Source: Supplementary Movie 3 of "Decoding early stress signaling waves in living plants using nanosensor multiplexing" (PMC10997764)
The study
The authors put carbon-nanotube optical sensors into leaves of living pak choi plants and record hydrogen peroxide (H2O2, a reactive oxygen species, ROS) and the plant hormone salicylic acid (SA) in the same leaf under different stresses.

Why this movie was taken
It is the high light experiment. The leaf tip was exposed to intense light (3000 µmol m-2 s-1) for 5 min, starting at t = 15 min according to the movie caption (about 10 min elsewhere in the paper). Left panel (ROS): H2O2 map, 0-50 µM, black through purple, red and yellow to white. Right panel (SA): SA map, 0-40 µM, black to cyan. The two sensors were infiltrated into neighbouring areas separated by a secondary vein; a reference sensor is not displayed. The colours are concentrations calculated from the dimming of near-infrared sensor fluorescence, not direct images of the leaf. The recording covers about 4 h, originally one image per 30 s; the printed clock appears to be h:min. No scale bar is visible.

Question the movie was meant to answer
Do the H2O2 and SA signals change around high light treatment, and if so when, where and for how long?

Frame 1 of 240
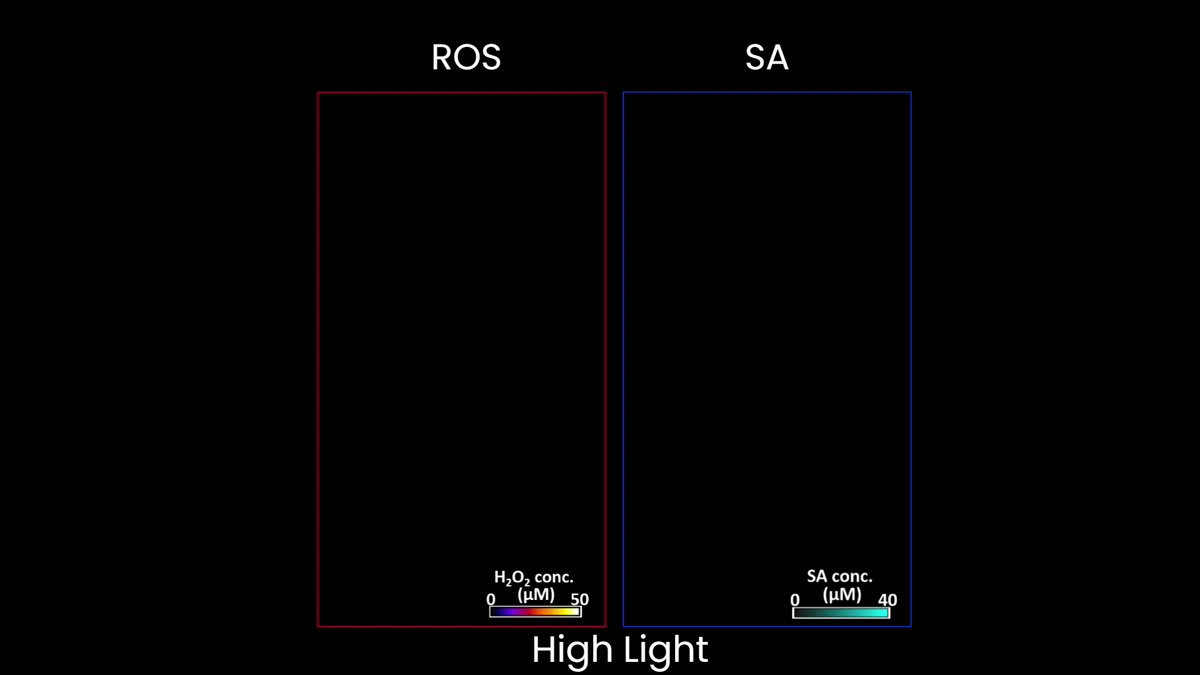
The living pak choi leaf here is at its unstressed baseline. Its mesophyll cells carry out photosynthesis, and their chloroplasts make small amounts of H2O2 whenever electrons leak to oxygen. Ascorbate peroxidases, peroxiredoxins and catalase normally keep that H2O2 low. When light exceeds what carbon fixation can use, leakage rises. In Arabidopsis, plasma-membrane NADPH oxidases such as RBOHD then relay an apoplastic ROS signal from cell to cell, with calcium, into tissue that was never illuminated. Salicylic acid is a slower partner: plants synthesise it from chorismate, largely through a pathway that begins in the chloroplast, and it feeds into defence and light acclimation.

The experiment will overload the leaf tip for 5 minutes and ask whether H2O2 and SA rise in two neighbouring areas separated by a secondary vein, and in what order.

At present neither area reports a rise, as both maps sit at the bottom of their scales with no patches or gradient. Since concentration is calculated from sensor dimming, this probably means no change from the starting reference rather than true absence of either molecule; living leaves always contain some of both. A blank opening frame cannot be excluded, because no clock is shown yet.

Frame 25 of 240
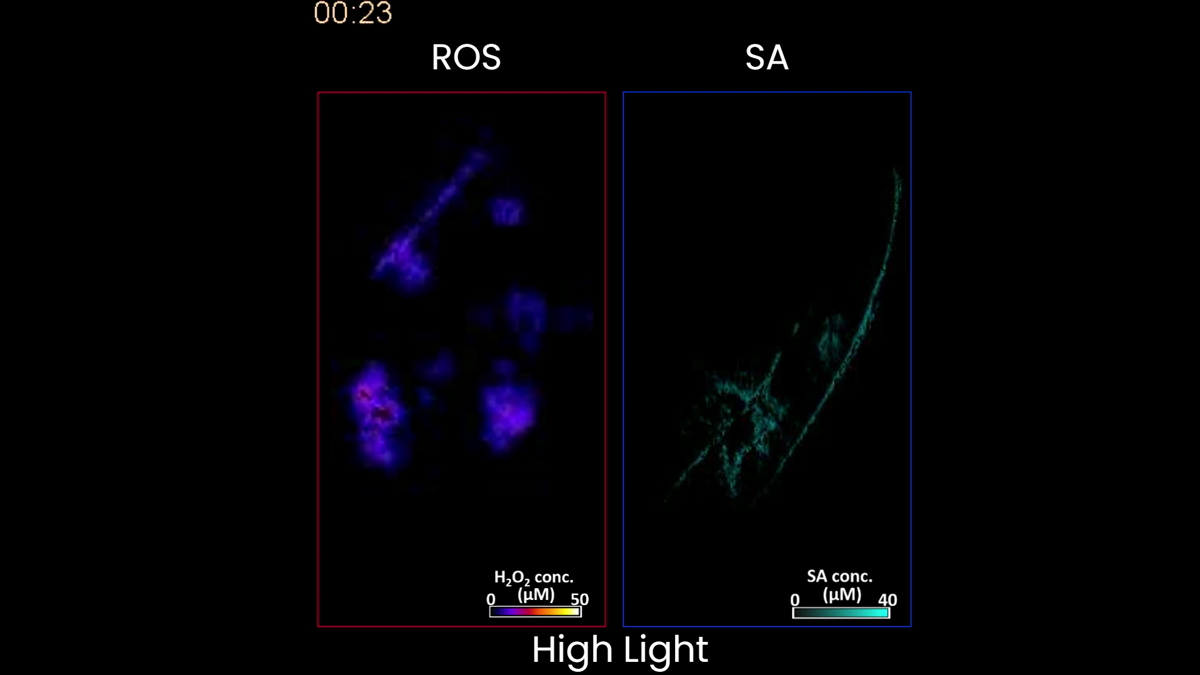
The mesophyll is now accumulating H2O2, most steeply around the light treatment. Two faint spots appear by 0:10 and creep to about 5 µM by 0:16, then strengthen and widen by 0:19 and 0:23, when cores read roughly 10 to 14 µM. Those first spots precede the captioned light at 15 min but fit the 10 min onset given elsewhere. If light ran from 15 to 20 min, H2O2 was still building after it ended. That fits overloaded chloroplasts plus RBOHD-type relay outrunning catalase and peroxidases, though the map cannot separate these sources. Several separate patches and a vein-like streak grow outward in place, with no single front advancing from the tip; uneven sensor loading could contribute.

The SA signal appears by 0:07, before either stated light onset, and then strengthens modestly. Light therefore cannot have started it if the clock is right. Faint SA also precedes the captioned stress in the study's wounding and heat recordings, so a background or drift in the sensor is likely. Its thin, edge-like lines fit that too, so an early SA response is unproven.

The dark map at 0:04 supports the earlier baseline reading.

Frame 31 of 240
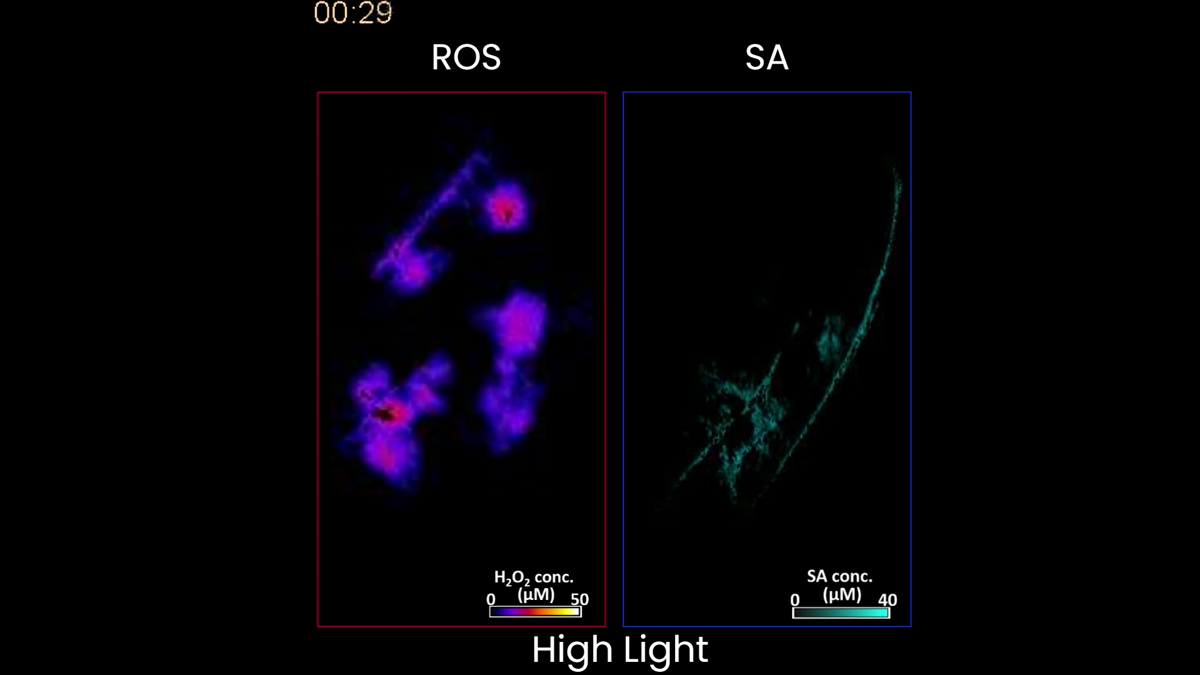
The mesophyll keeps building H2O2 about 9 minutes after the stated end of the light, now mainly where it had lagged. Two formerly faint areas on the side away from the vein-like streak climb steadily through 0:29, from about 4 to 15 µM, one nearing 20 µM, and the core of the opposite cluster rises just as steeply, while the lower patch beside them levels off near 11 µM. Leaf H2O2 is normally scavenged within minutes, so this probably reflects continued production, perhaps by NADPH oxidases. Slow sensor response could add delay, but a uniform lag would not explain such different timing. Neighbouring patches now join through weak bridges, consistent with cell-to-cell relay or with intervening tissue crossing the display threshold; no ordered wave from the tip is evident.

SA creeps up by about 1 µM in its brightest tissue, too little to count as a separate post-light rise.

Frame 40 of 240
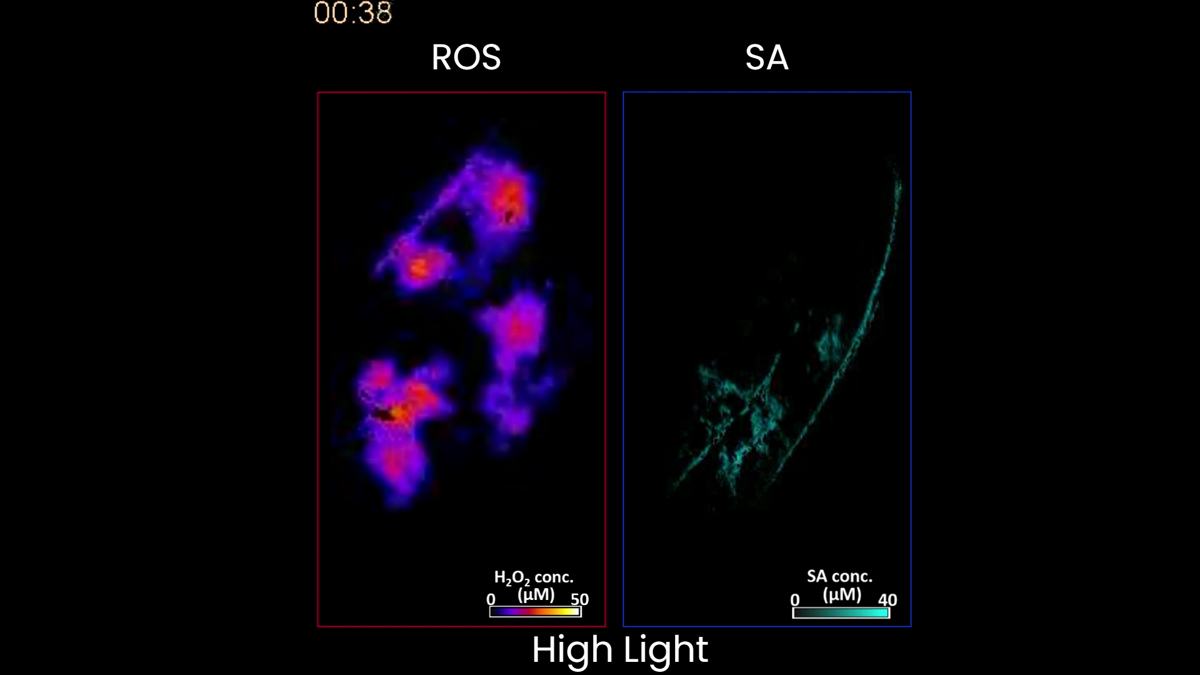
The mesophyll is still accumulating H2O2 18 minutes after the stated end of the light, but its regions now diverge. The patch at one end of the vein-like streak climbs from 0:34 and reaches roughly 25 µM by 0:38. The patch near the streak's other end gets there sooner, by about 0:32 to 0:35, then broadens until the tissue between it and the streak fills in, while its own core already eases slightly. The cluster on the opposite side intensifies along one arm to above 20 µM, whereas the patch on the side away from the streak stops rising and a lower one barely changes near 12 µM.

Opposite trends in one leaf argue against a uniform drift in sensor brightness and suggest that each region sets its own balance of production and scavenging. In Arabidopsis, RBOHD-dependent ROS waves cover centimetres within minutes, so this slow, in-place growth probably reflects sustained local production after any such relay has passed, with some diffusion at the margins. Gradual sensor response remains possible.

SA gains only about another 1 µM in its brightest tissue, to roughly 5 µM, so the continuing H2O2 rise still has no comparable SA counterpart.

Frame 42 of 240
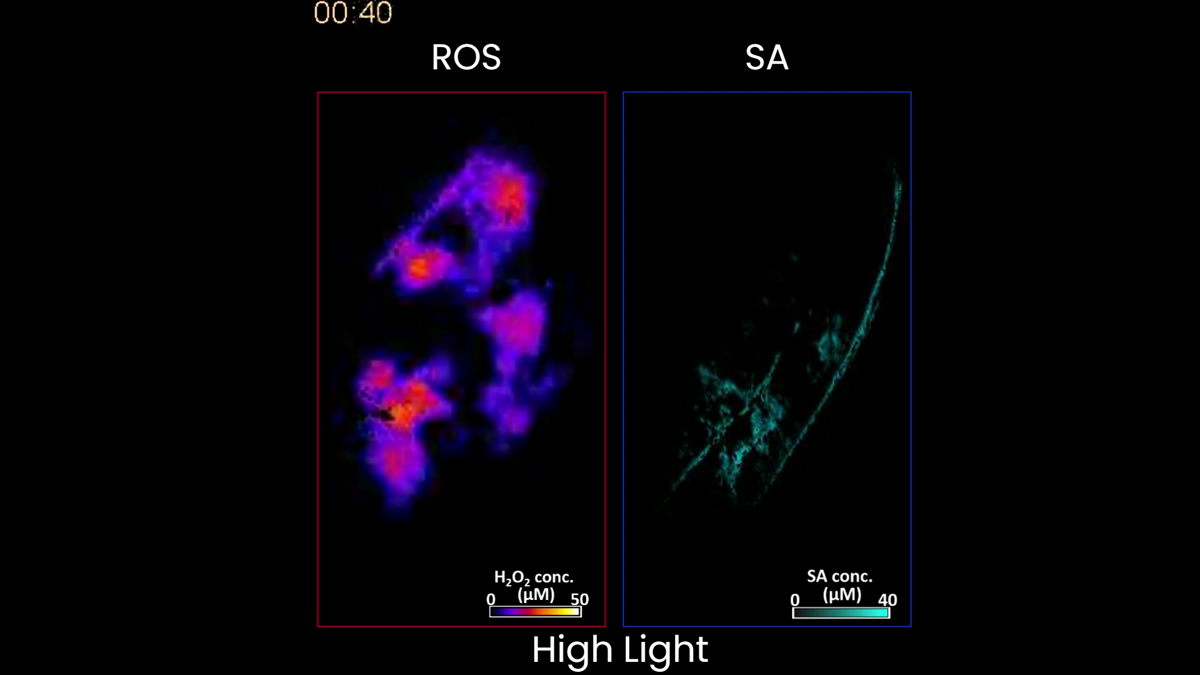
The mesophyll's H2O2 build-up may be starting to plateau about 20 minutes after the stated end of the light, although two minutes is too short to call a peak. The core of the patch at the far end of the vein-like streak dims slightly, and the patch on the leaf side away from the streak's other end loses its reddish centre. The tissue bridging the two patches by the streak fills in further, while the opposite cluster stays strong with a slightly broader core. Where cores dim, scavenging by peroxidases and catalase has probably begun to match or exceed production. The widening bridge fits H2O2 spreading outward or weak production there, but the movie cannot tell these apart.

The dark pit in the first core fills in as that core dims, so such pits more likely mark failed or out-of-range concentration values than tissue without H2O2.

SA is essentially unchanged, with only a few extra faint specks, so no SA rise follows the H2O2 yet.

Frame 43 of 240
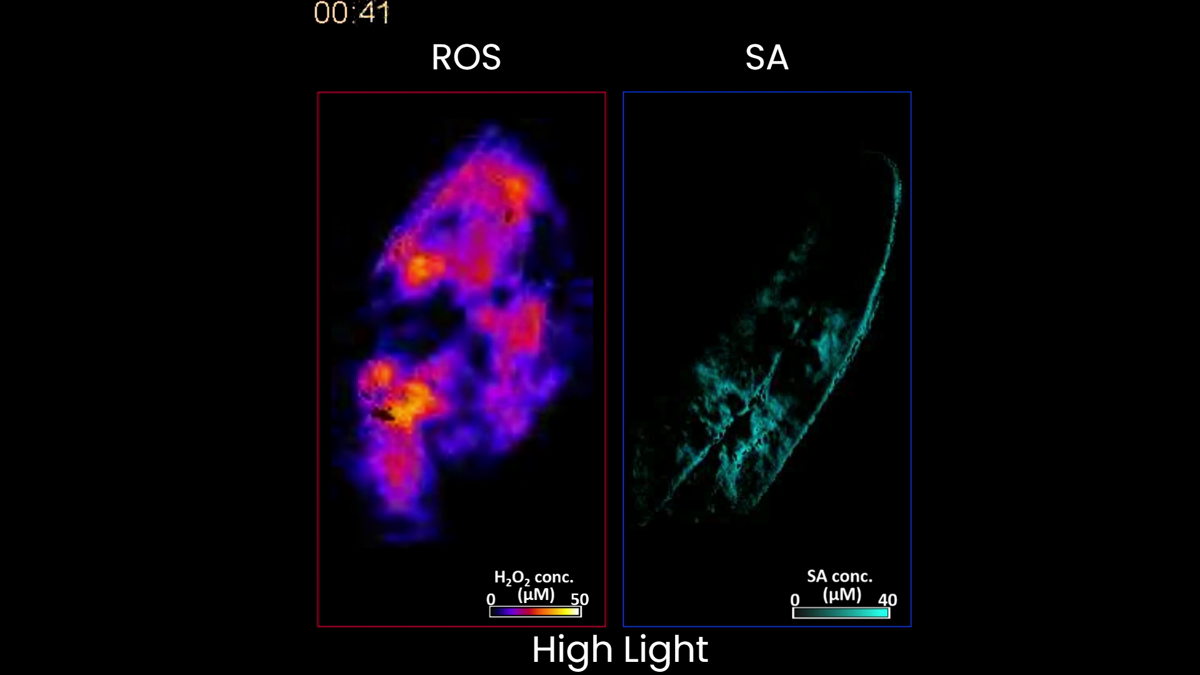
The leaf's H2O2 and SA readings both jump within about a minute, roughly 21 minutes after the stated end of the light, and this is probably not mainly metabolism. H2O2 rises by about 4 to 7 µM whether the tissue was faint or already hot, so its mean nearly doubles: the cluster opposite the vein-like streak reaches the orange range, around 35 µM, and much of the quiet tissue between patches crosses into view. SA, which had only crept to about 5 µM, gains about 6 µM along its existing patches and spreads into new tissue in the same step.

An RBOHD-driven burst could raise H2O2 this fast, but SA must be synthesised through several enzymes, and production should scale with local activity rather than add one amount everywhere. A shared drop in sensor brightness, or an error in the reference reading by which such sensor signals are divided (PMC13725256), would read as both molecules rising. No comparable joint jump occurs in the study's wounding, infection or heat recordings. A local change may lie beneath it: the tissue between the two patches by the streak gains twice as much as the rest, while the core at the streak's far end does not rise at all.

The possible plateau suggested at 0:40 cannot be judged across such a step.

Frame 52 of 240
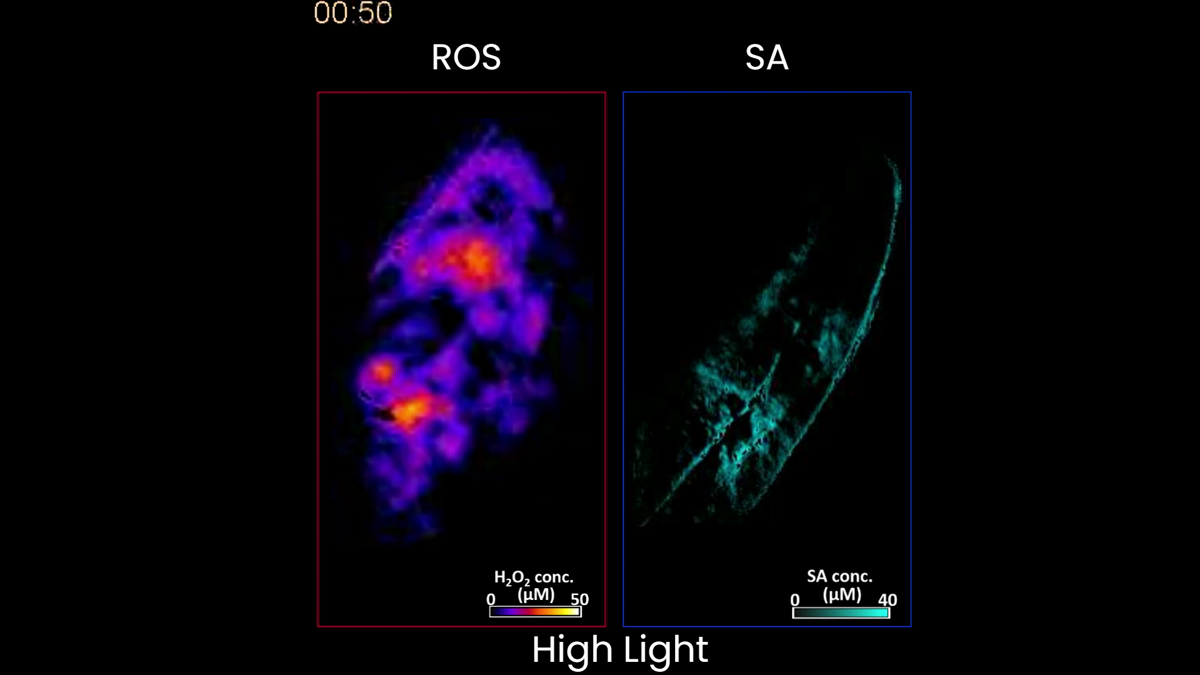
Across much of the leaf, H2O2 removal now outpaces production, 21 to 30 minutes after the stated end of the light. The patch at the narrow end of the mapped area loses its hot core by about 0:47, falling from 20 to below 10 µM, and a low-H2O2 hole opens there, while the opposite margin and the tissue beyond the strong cluster fade more steadily. Catalase and peroxidases probably drive this as production wanes, with diffusion diluting the peaks. That cluster keeps a shrinking core above 30 µM, so production may persist there.

One inner patch instead climbs from about 20 to nearly 30 µM by 0:47 to 0:49, while its neighbour dims from about 0:44. This could be H2O2 moving between them or a later local burst; the map cannot distinguish these.

SA stays near its raised level in its brightest tissue, though the patch near the margin fades by about a fifth. Shared brightness recovery therefore cannot explain the H2O2 fall, but the jump at 0:41 remains uncertain. Slower SA turnover would fit, as would a lasting sensor offset.

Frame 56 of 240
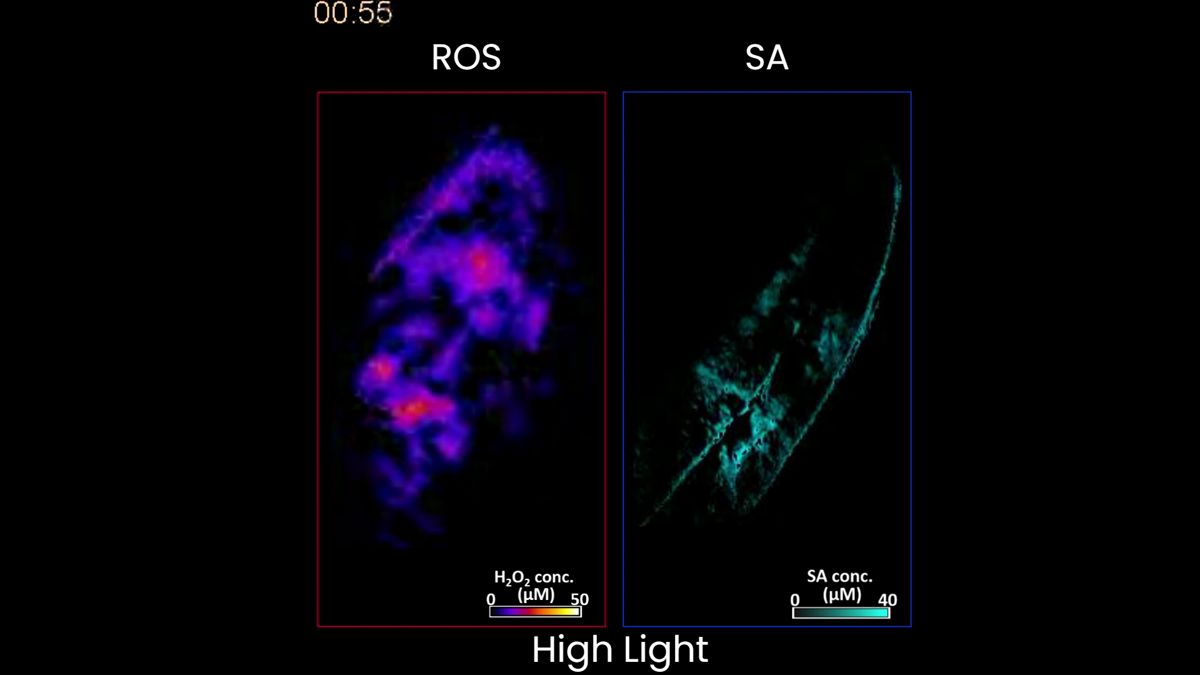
H2O2 removal now dominates even in the mesophyll patches that had held out longest, 30 to 35 minutes after the stated end of the light. The inner patch that peaked late and the opposite cluster with its small neighbour change little until 0:52, then fall quickly. By 0:55 the inner core is down from orange to pinkish red, roughly 30 to below 20 µM, and the cluster keeps only a small red-orange centre. The late local rise was therefore brief, and any remaining production in the cluster is no longer enough to hold its level.

The cores fall without their surroundings brightening, and tissue beyond the cluster drops towards the display floor. Spreading alone would widen the patches, so net breakdown, probably by catalase and peroxidases, is the better explanation. The vein-like streak and some moderate patches change less, so clearance is uneven.

SA stays nearly steady, with slight fading at the margins, so it is not following the H2O2 decline on this timescale; slower turnover or a sensor offset both remain possible.

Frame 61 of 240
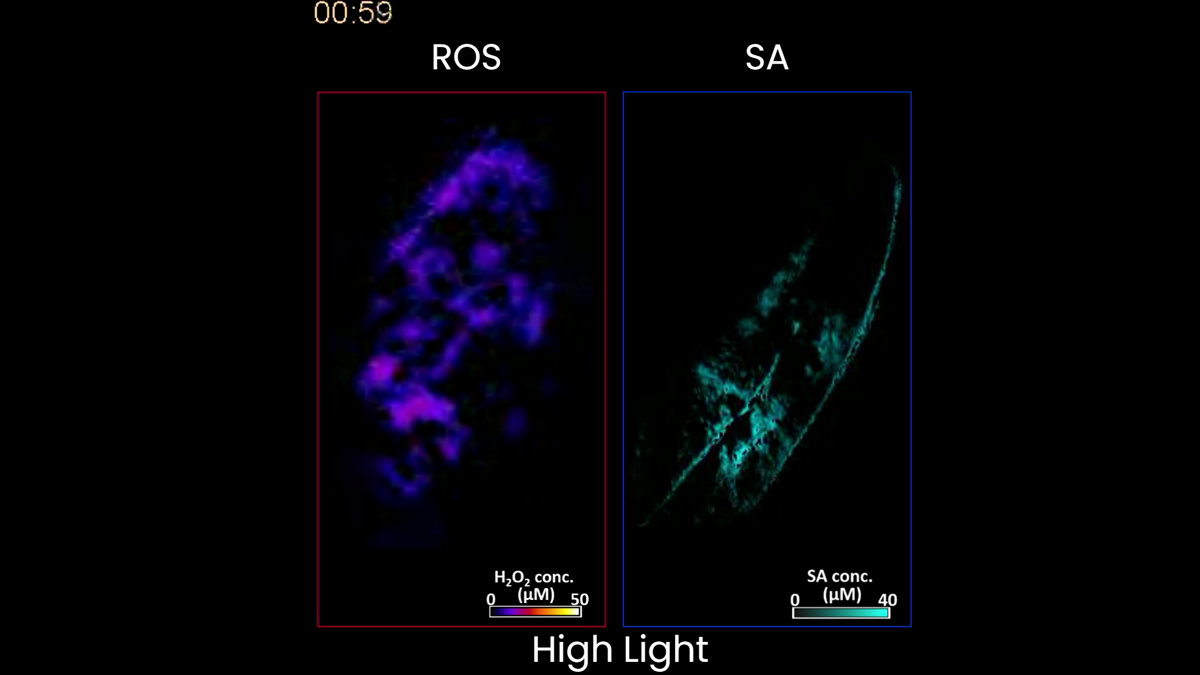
The mesophyll loses its last H2O2 hot spots, and by 39 minutes after the stated end of the light every region reads below about 15 µM. The inner patch and the opposite cluster keep falling together: the steepest minute is 0:55 to 0:56, but most of the loss is spread over the whole interval, and the inner patch drops from 17 to 4 µM as its tissue breaks into weak islands around low-H2O2 pockets. The arched band beyond the far end of the vein-like streak holds near 9 µM, while the streak itself fades by about a third.

Ascorbate peroxidase has the higher affinity for H2O2 (PMC4490509), whereas catalase works best when there is more of it, which fits the hottest tissue losing most once production has waned. The small step may still include a brightness or focus shift confined to the H2O2 area, since SA stays essentially steady. The fall also means the H2O2 sensor has regained fluorescence, so permanent bleaching cannot explain the whole earlier rise. SA's persistence still does not separate slow turnover from an offset.

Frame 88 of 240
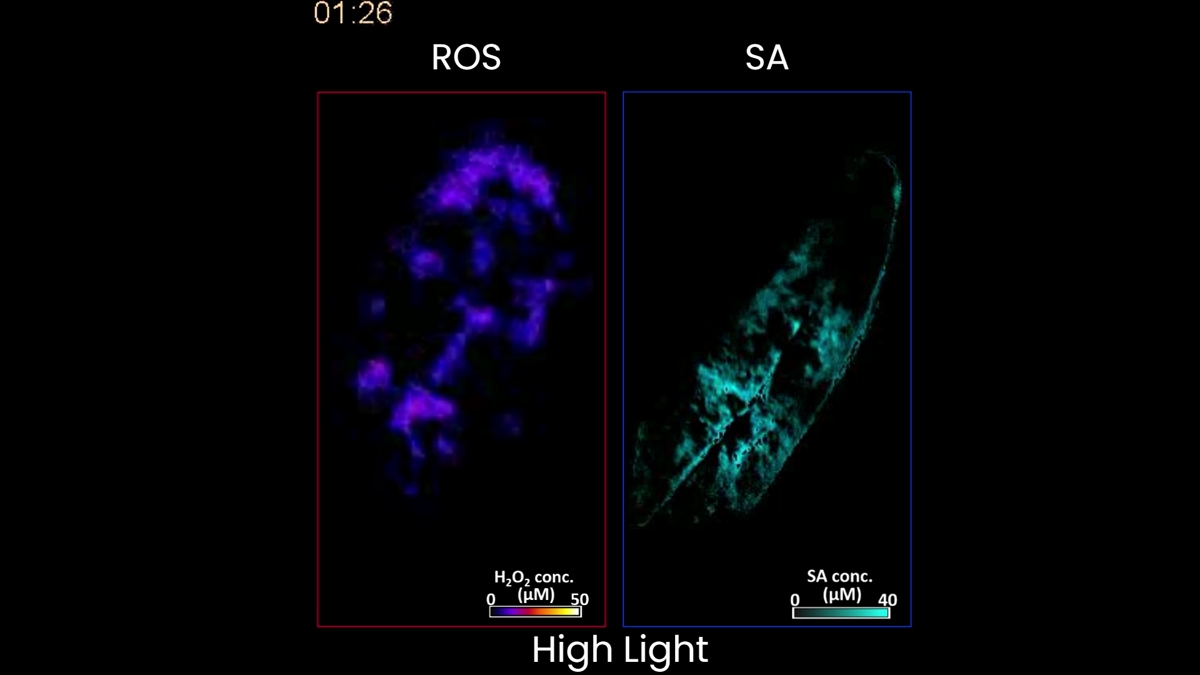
The two signals now part ways: the mesophyll clears most of its remaining H2O2 and settles at a low level, while SA starts a slow rise. H2O2 falls until about 1:08 to 1:10, some 50 minutes after the stated end of the light, and the weak tissue between patches drops out first. Over the same minutes SA in its brightest tissue already creeps from about 10.5 to 12.5 µM, a divergence that no shared change in brightness can produce.

At 1:11 both readings step up at once, by about 1.5 to 2 µM at nearly every level, which repeats the jump at 0:41 on a smaller scale and probably reflects sensor brightness or the reference reading. The apparent H2O2 recovery and the broader arched band belong to this step, because H2O2 then holds level, mostly below 15 µM. Scavenging has probably come into balance with modest continued production, though incomplete sensor reversal could also leave a residue.

SA keeps strengthening after the step, reaching about 18 µM in its brightest tissue by 1:26 and filling lamina beside the vein and toward the margin. This gradual spread fits enzymatic synthesis from chorismate, perhaps promoted by the earlier H2O2, but does not prove causation.

